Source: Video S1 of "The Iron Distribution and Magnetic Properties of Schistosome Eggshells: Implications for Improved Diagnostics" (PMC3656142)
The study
The authors examine iron, magnetic properties and surface structure of eggs of the parasitic worms Schistosoma mansoni and S. japonicum, purified from livers of infected mice. They ask what underlies a diagnostic method that uses magnetic microspheres to recover eggs from feces.

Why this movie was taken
It belongs to the tests of eggs in magnetic fields with and without microspheres; this one has microspheres. Eggs that had been incubated with magnetic microspheres are filmed in suspension under a light microscope (grayscale, single panel, no fluorescent marker). A magnet is used to apply about 0.1 T with a field gradient of about 35 T/m. A figure using frames from this video says the magnet is rotated around the suspension by 180 degrees in about 0.5 s. That figure labels the egg S. mansoni; the methods mention fixed S. japonicum eggs for the magnet test, so the species is not fully certain. Frame interval and scale are not stated.

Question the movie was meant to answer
How do the eggs and microspheres behave when the applied magnetic field changes?

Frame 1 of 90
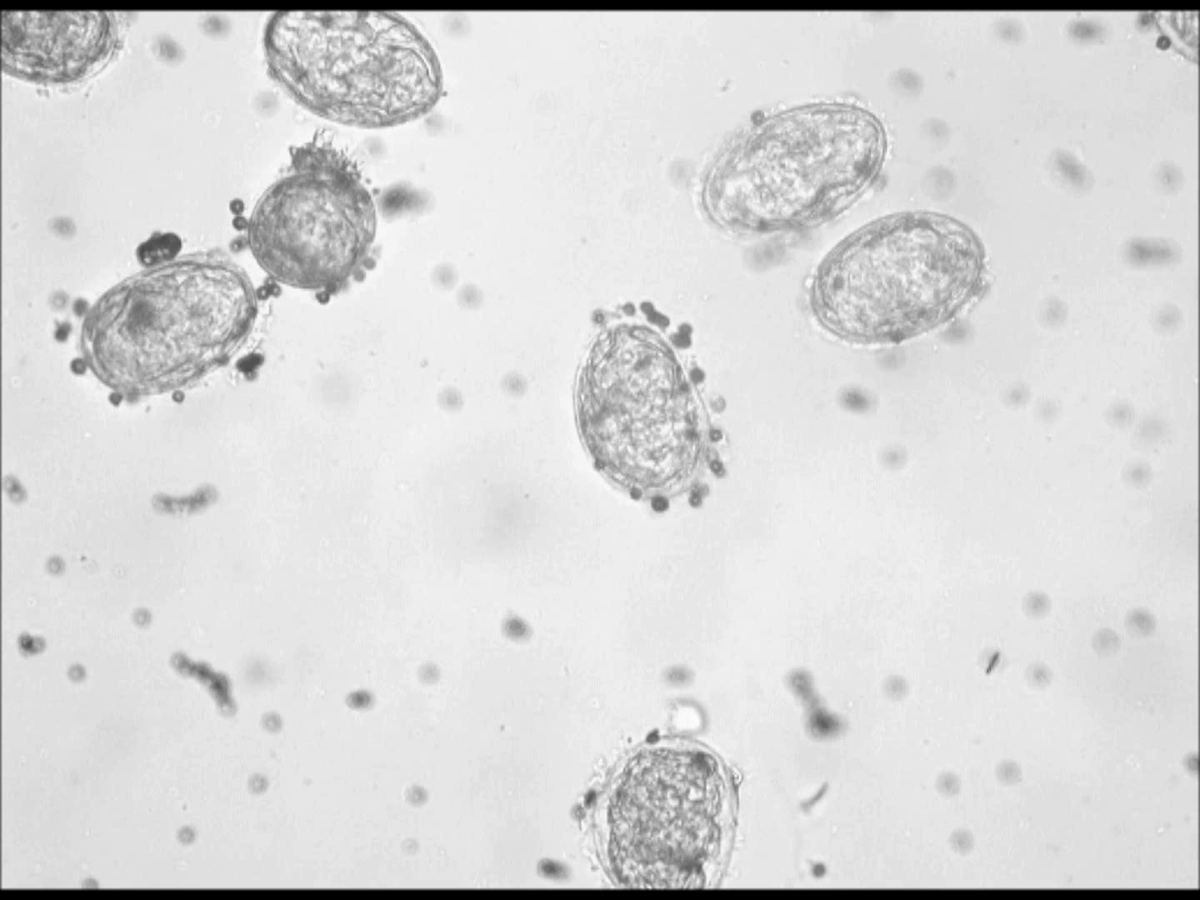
These are schistosome eggs, each a microscopic capsule in which an embryo develops into a ciliated miracidium inside a tough shell of cross-linked protein. In a host, the porous shell lets nutrients in and secreted antigens out, and its outer surface bears fine microspines and binds host material. The study asks whether iron in this shell, or its surface texture, explains why magnetic microspheres recover eggs. Here the magnet tests whether attached beads can transmit force and torque to an egg, which itself probably contributes little magnetism. Any movement should be read as passive, particularly if the eggs are fixed.

At the start, bead binding is uneven. The central egg and the two neighbours at left carry single beads and small clumps along their shells, while the paired eggs at upper right carry few. The shells look intact around granular contents, and one rounded egg, perhaps seen end-on, holds a shaggy tuft, probably residual liver tissue that could also trap beads. Most free beads are dispersed, and the few short chains point in different directions, so no strong common field alignment is evident yet. No prominent lateral spine is visible, and the rounded ovals fit S. japonicum better than S. mansoni, though orientation could hide a spine.

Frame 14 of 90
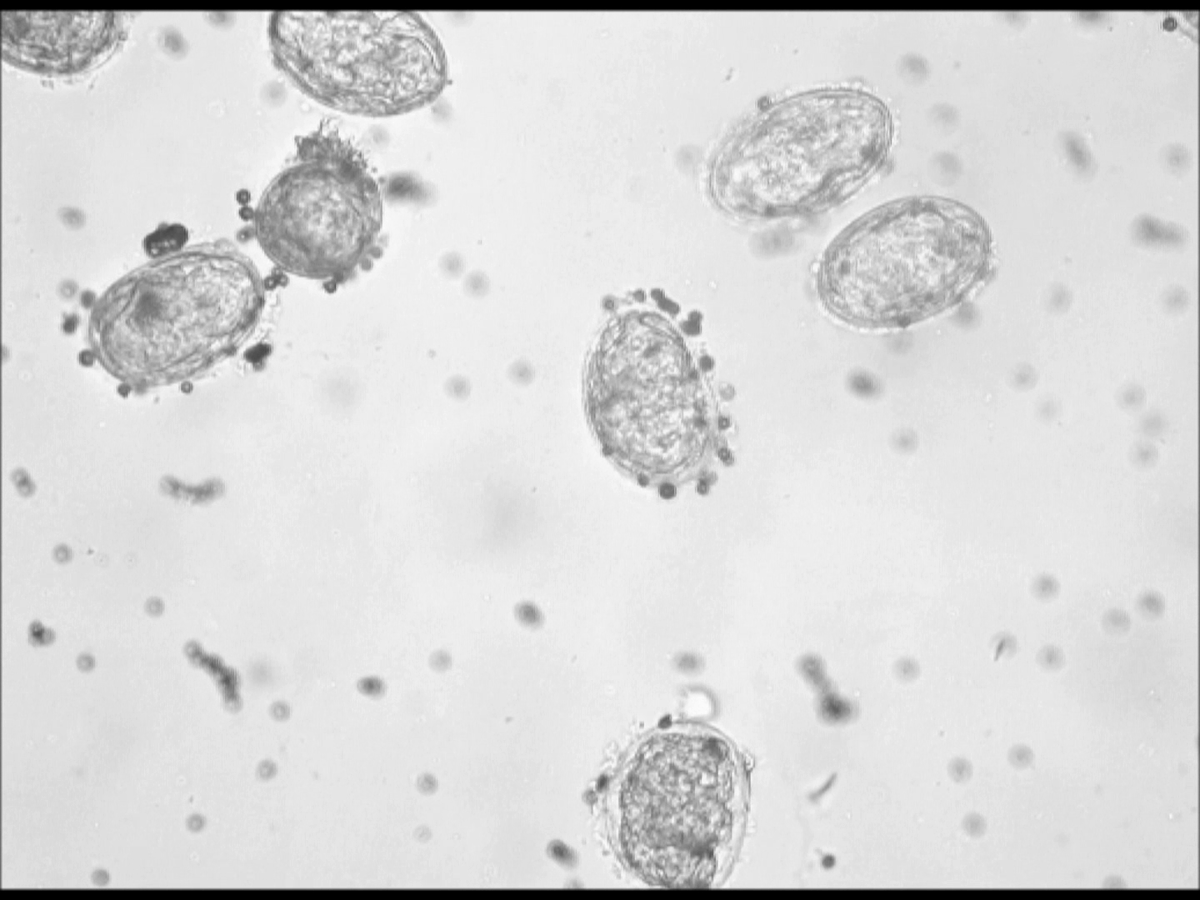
The free bead chains are beginning to feel a turning field, while the eggs are still carried along passively. Six of the clearest free chains and small clumps, including the curved chain below the left-hand egg, turn the same way, clockwise, by roughly 10 to 20 degrees, whereas no egg turns by more than about one degree. Chains are magnetically elongated and meet little drag, so they should respond to a weak or changing field before an egg does. Weak shear is a poorer explanation, because the fluid as a whole swirls by less than a degree, and in the opposite sense. The chains do not yet share one direction, so the field is probably still weak here.

All the eggs drift gradually in nearly the same direction and by a similar distance: the bead-studded central egg, the almost bare pair and the free single beads. Magnetic pulling through bound beads should move heavily loaded eggs differently from poorly loaded ones, so slow bulk flow, or movement of the stage, is the likelier cause. Bound beads keep their places along each shell, so attachment withstands this gentle motion. The egg contents show no visible movement of a miracidium.

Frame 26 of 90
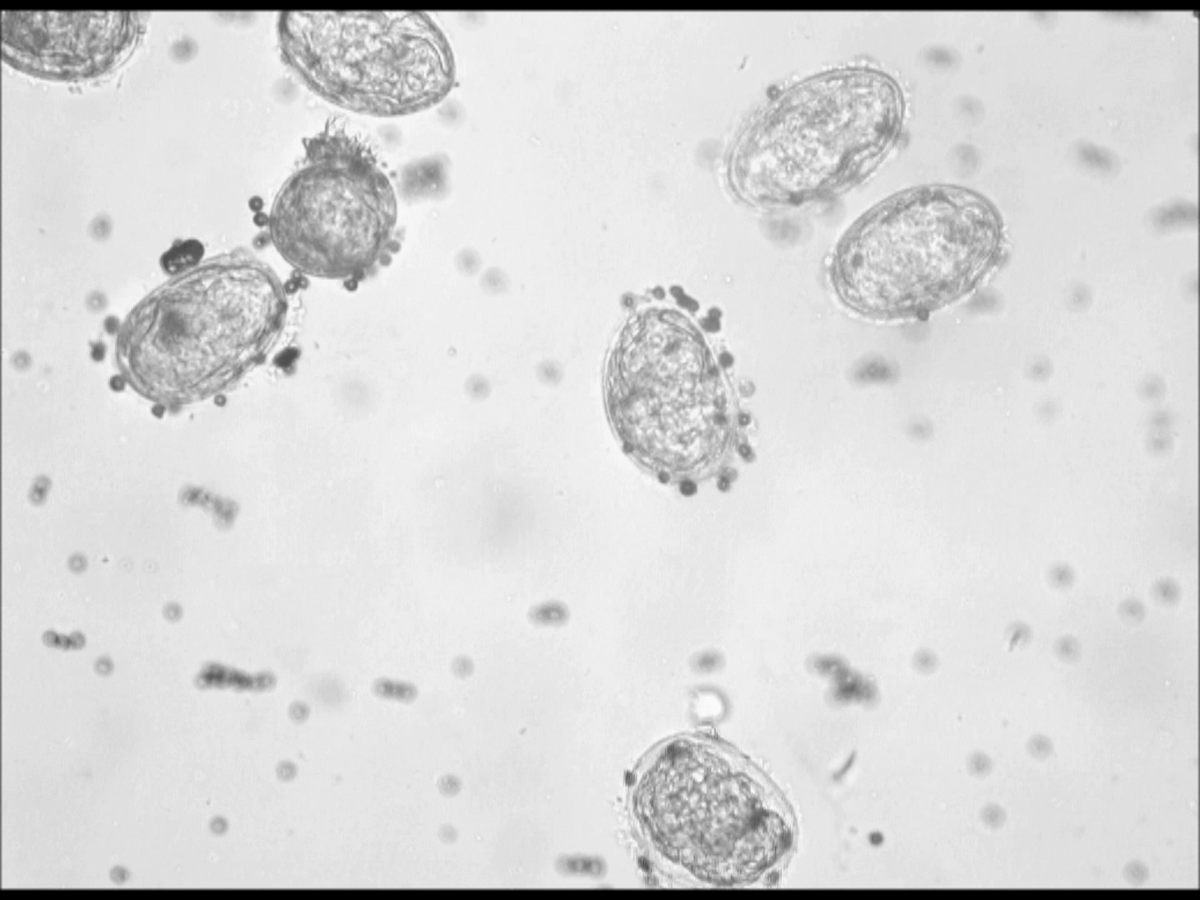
The field has probably swung strongly, and the beads answer well before the eggs. Free chains bend by frame 16 and lie straight by frame 19, within two successive distinct images, most turning nearly parallel; at least one doublet stays steep. The swing is too quick between images to show its sense directly, but the slower chains continue the earlier clockwise turn. Bead moments align with the field and couple their neighbours, so an elongated chain follows almost at once.

The eggs follow more slowly, as expected for large bodies facing much more viscous drag. When the chains are already aligned, the lowest egg has turned only about 7 degrees and the others 2 or less. The lowest egg then turns most, by roughly 55 degrees, anticlockwise, its shell-bound beads moving round with it, while the central egg hardly turns despite its many beads. Bead arrangement, perhaps partly cancelling torques, may matter more than number. The left-hand egg and the rounded egg turn together by about 5 to 7 degrees, joined through the beads between them.

The sparsely loaded pair also starts to turn in the plane, by about 7 and 3 degrees, so a few beads, some perhaps out of view, may be driving them. No shell deforms and no miracidium moves, consistent with passive turning.

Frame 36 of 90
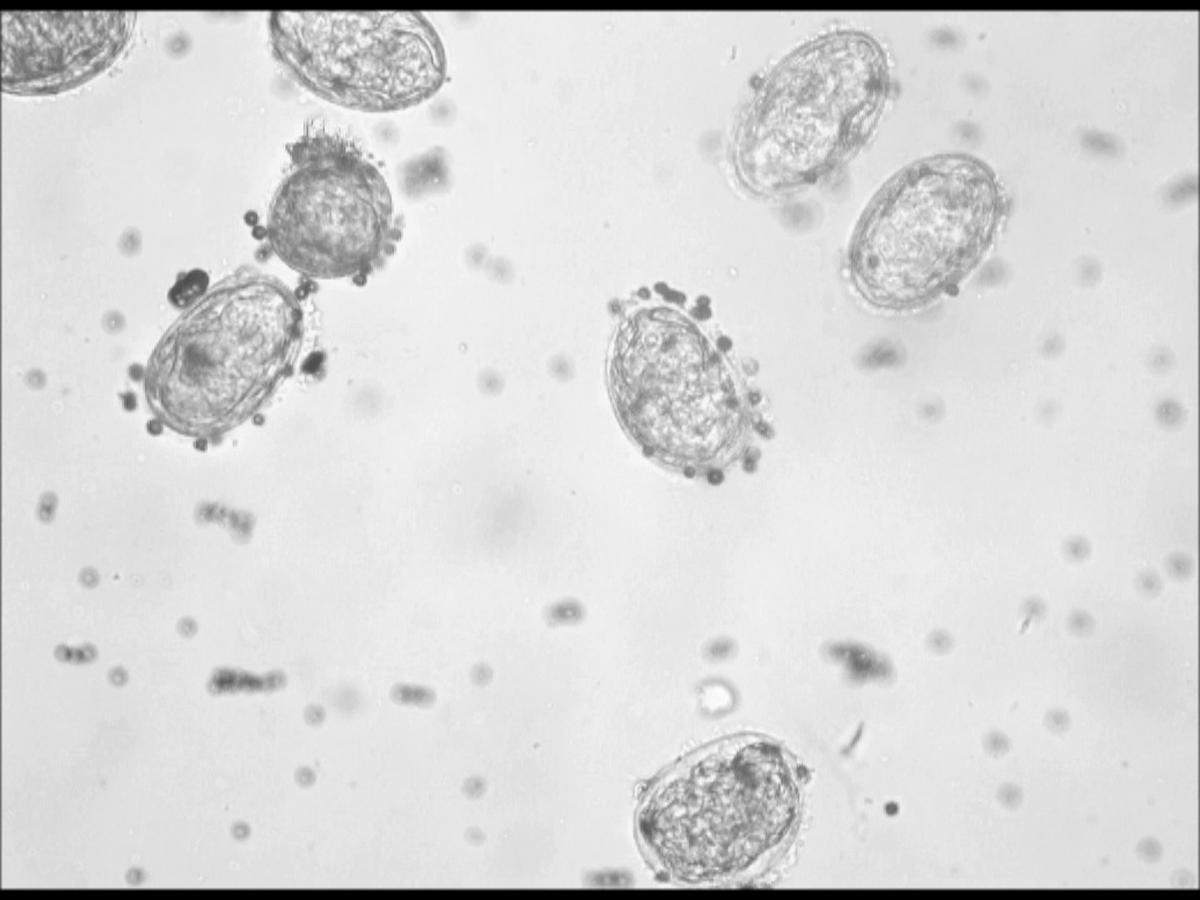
The eggs are now probably catching up with a field direction that the bead chains have already taken. Most free chains stay near their earlier alignment, while every egg whose turning can be judged rotates in the same sense, anticlockwise. The lowest egg turns furthest, by about 70 degrees, and its shell-bound beads and internal dark patches go round together, so shell and embryo move as one passive body. It has now turned almost 130 degrees since the chains swung. The left-hand egg, paired eggs and central egg turn more modestly, roughly 13 to 23 degrees. The central egg is therefore slow rather than stuck, which fits weak net torque from its beads, not full cancellation.

The fluid now seems to swirl gently too, since beads on opposite sides of the field drift in opposite directions. That circulation amounts to only a few degrees, too little to explain the egg rotations. The rounded egg turns by about 10 degrees in the same sense as its left-hand partner, so the bead joint is passing on much of the turn. No bound bead visibly detaches.

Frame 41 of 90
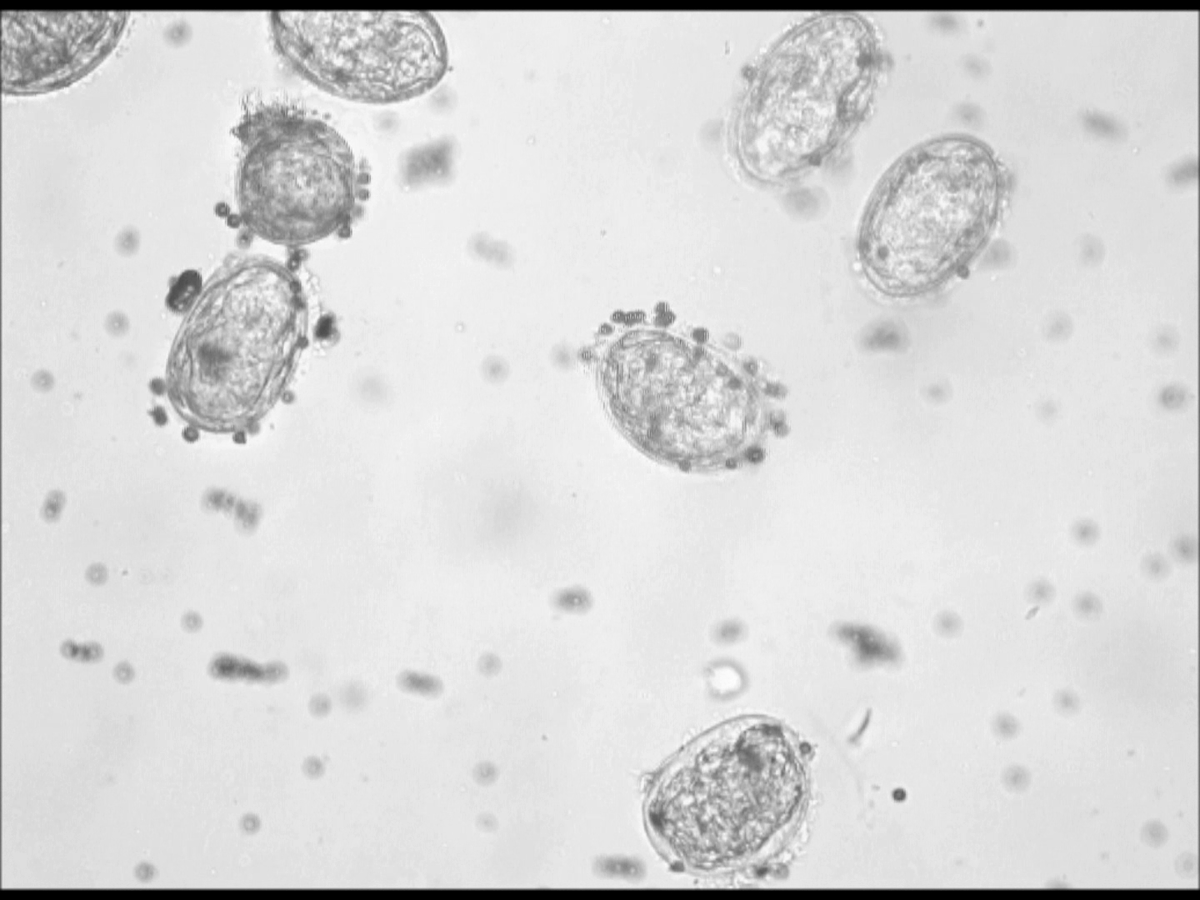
The central egg is now being swung round by its beads rather than creeping. It turns about 30 degrees, mostly late in the interval, and its bead clumps keep their places on the shell. This weakens my earlier idea of weak net torque: the egg probably sat near an orientation where its beads' torques almost balanced, then sped up as it left it. The lowest egg, previously fastest, turns under 10 degrees and may be nearing alignment.

The left-hand egg and the rounded egg now rotate together by roughly 15 to 20 degrees, the shaggy tuft swinging with them. Their bead joint therefore transmits torque and behaves as a fairly stiff link.

Several free chains lean a few degrees the opposite way, against both the eggs and the faint swirl. Fluid flow cannot easily explain that; the field direction has probably shifted slightly while the eggs still complete their slower turn. No beads visibly detach.

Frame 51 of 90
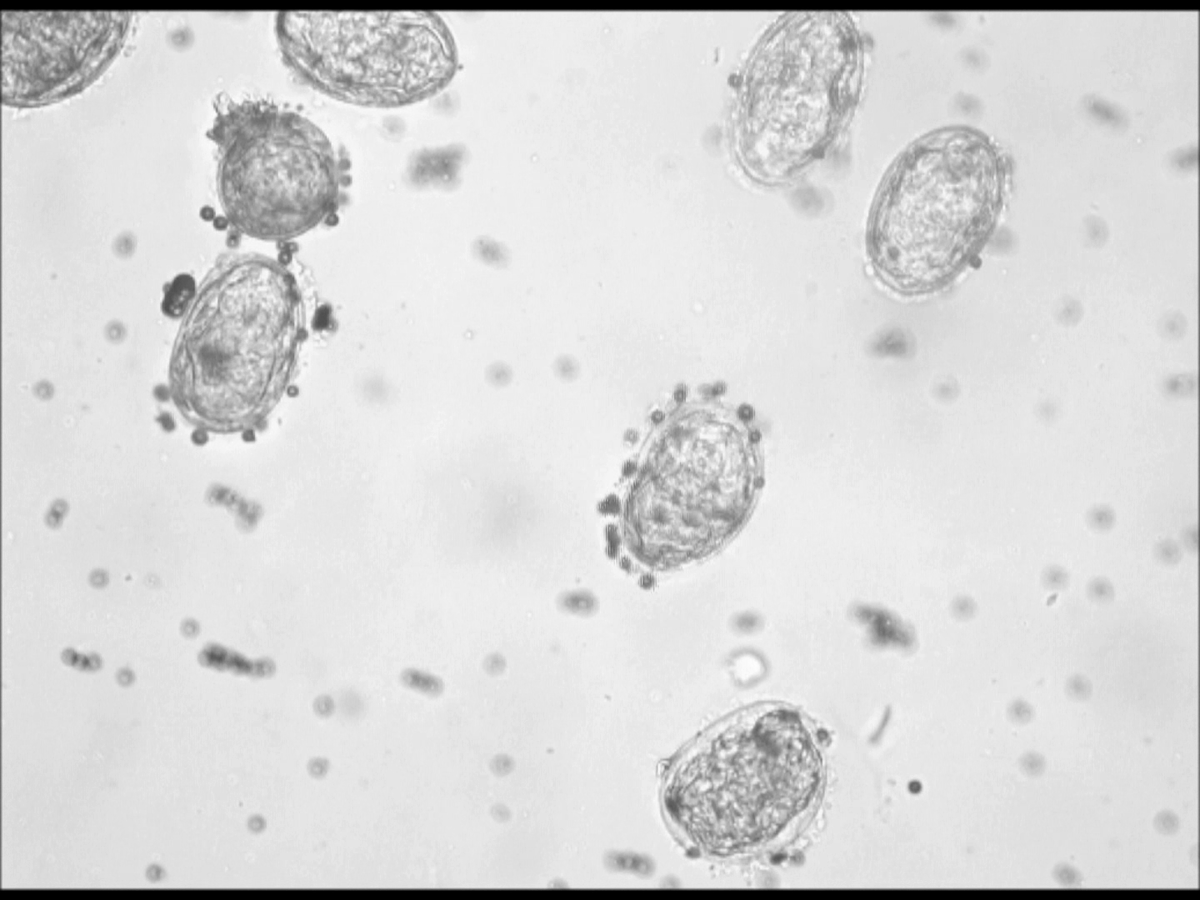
The central egg is now the fastest mover, as expected if its bound beads carry a net polarity that started almost opposed to the field. Torque on such a moment is small near opposition and peaks when it lies crosswise. The egg turns about 90 to 100 degrees, with its bead clumps keeping their order along the shell, so attachment holds even under this faster drive. Its turn since the start well exceeds 90 degrees, more than simple axial alignment in a reversed field would need, so the beads probably retain some fixed magnetisation.

This egg also moves about half its length toward the lowest egg, while nearby beads barely shift. Flow alone cannot explain that; a field gradient or off-centre drag may contribute.

The other eggs rotate only a few to about 10 degrees and may be near equilibrium. Free chains again tilt slightly the opposite way, supporting a continuing small field shift. The eggs' long axes now lie largely across the chains, suggesting bead placement, not egg shape, sets their orientation.

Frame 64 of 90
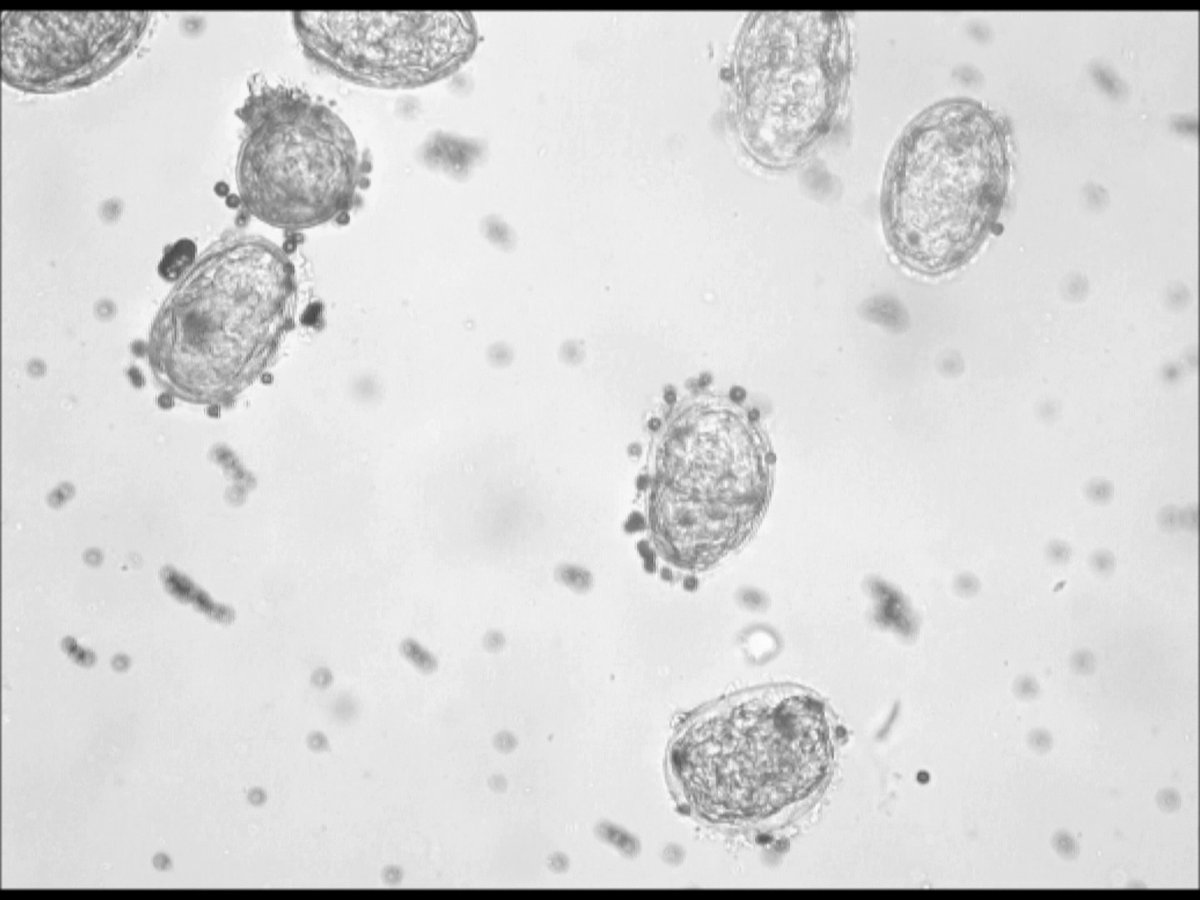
The field is probably swinging again, and the bead-driven objects now split according to how far each was from balance. Free chains turn clockwise by roughly 15 to 25 degrees, about half of it between frames 61 and 64, and the lowest and left-hand eggs turn the same way by about 15 degrees. The central egg first goes on anticlockwise by about 23 degrees, ever more slowly, and stops near frame 61 with its beads in the same places on the shell. By frame 64 it has turned back clockwise by about 6 degrees. It was probably finishing its earlier swing, its torque falling as it neared balance, and is now picked up by the moving field. The sparsely beaded pair still turns anticlockwise, by about 10 degrees. Bulk swirl cannot easily give opposite rotations, so each egg's own bead arrangement is the better explanation.

The rounded egg turns clockwise by about 12 degrees, the same as its partner, so their bead joint still transmits torque stiffly. The largest free chain travels several times farther than nearby single beads, consistent with gradient pull scaling with bead number, though flow at a different depth could contribute.

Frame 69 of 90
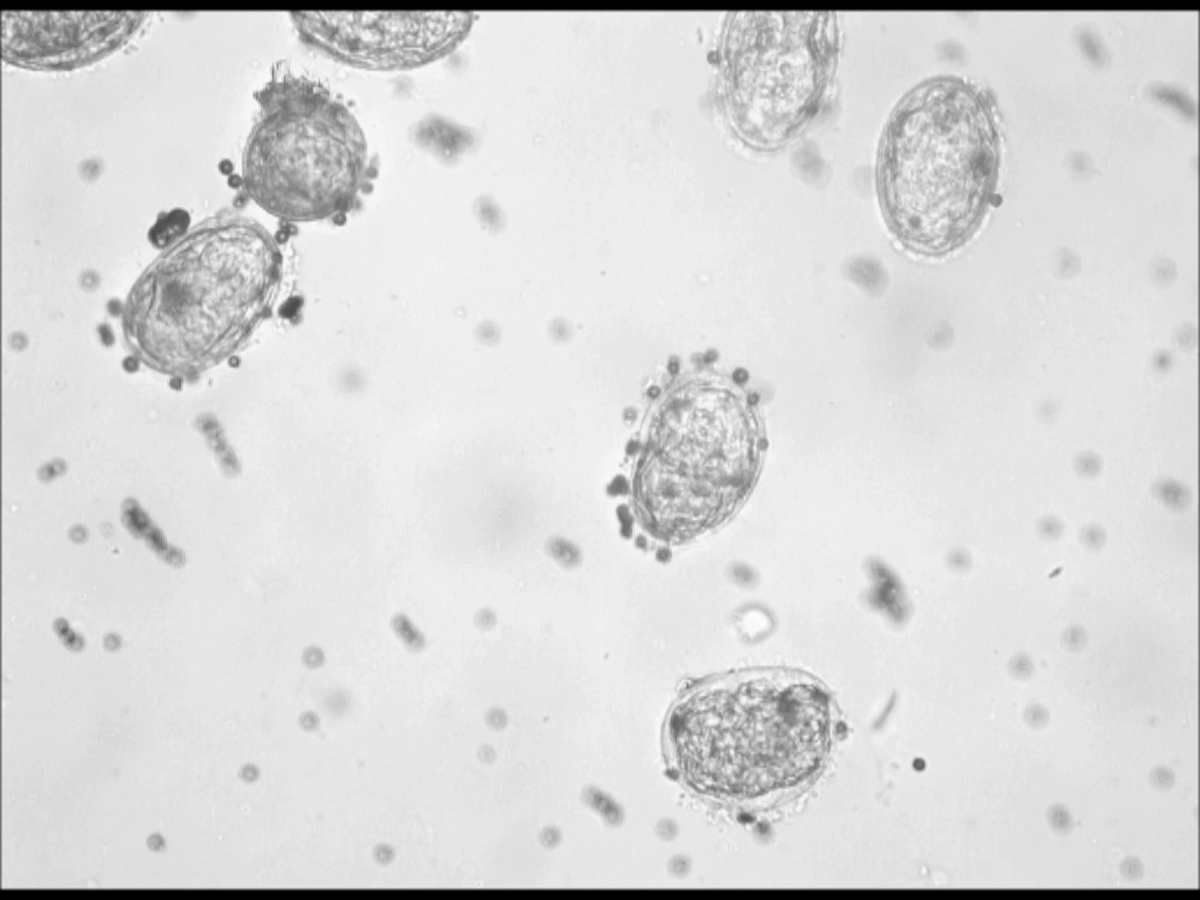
The beads now steer most of the eggs together. The central egg keeps up the clockwise turn it has just begun, by about 10 degrees, as do the lowest, left-hand and rounded eggs, while many free chains turn the same way by roughly 5 to 15 degrees. Since eggs and chains keep nearly equal pace, these eggs are probably close to magnetic balance and following a slowly rotating field with little added lag. Bead positions hold around each shell, so adhesion continues to carry the torque.

The rounded egg matches its partner, so their bead joint again acts almost rigidly. The sparsely beaded right-hand egg still tilts anticlockwise, by about 8 degrees, continuing the turn it began when the chains first swung. With so few beads its torque is probably weak, so it may simply still be catching up with that first change; hidden beads or local flow may contribute.

Most eggs and single beads share a drift, whereas the largest chain travels more than twice as far, supporting stronger gradient pull on clustered beads.

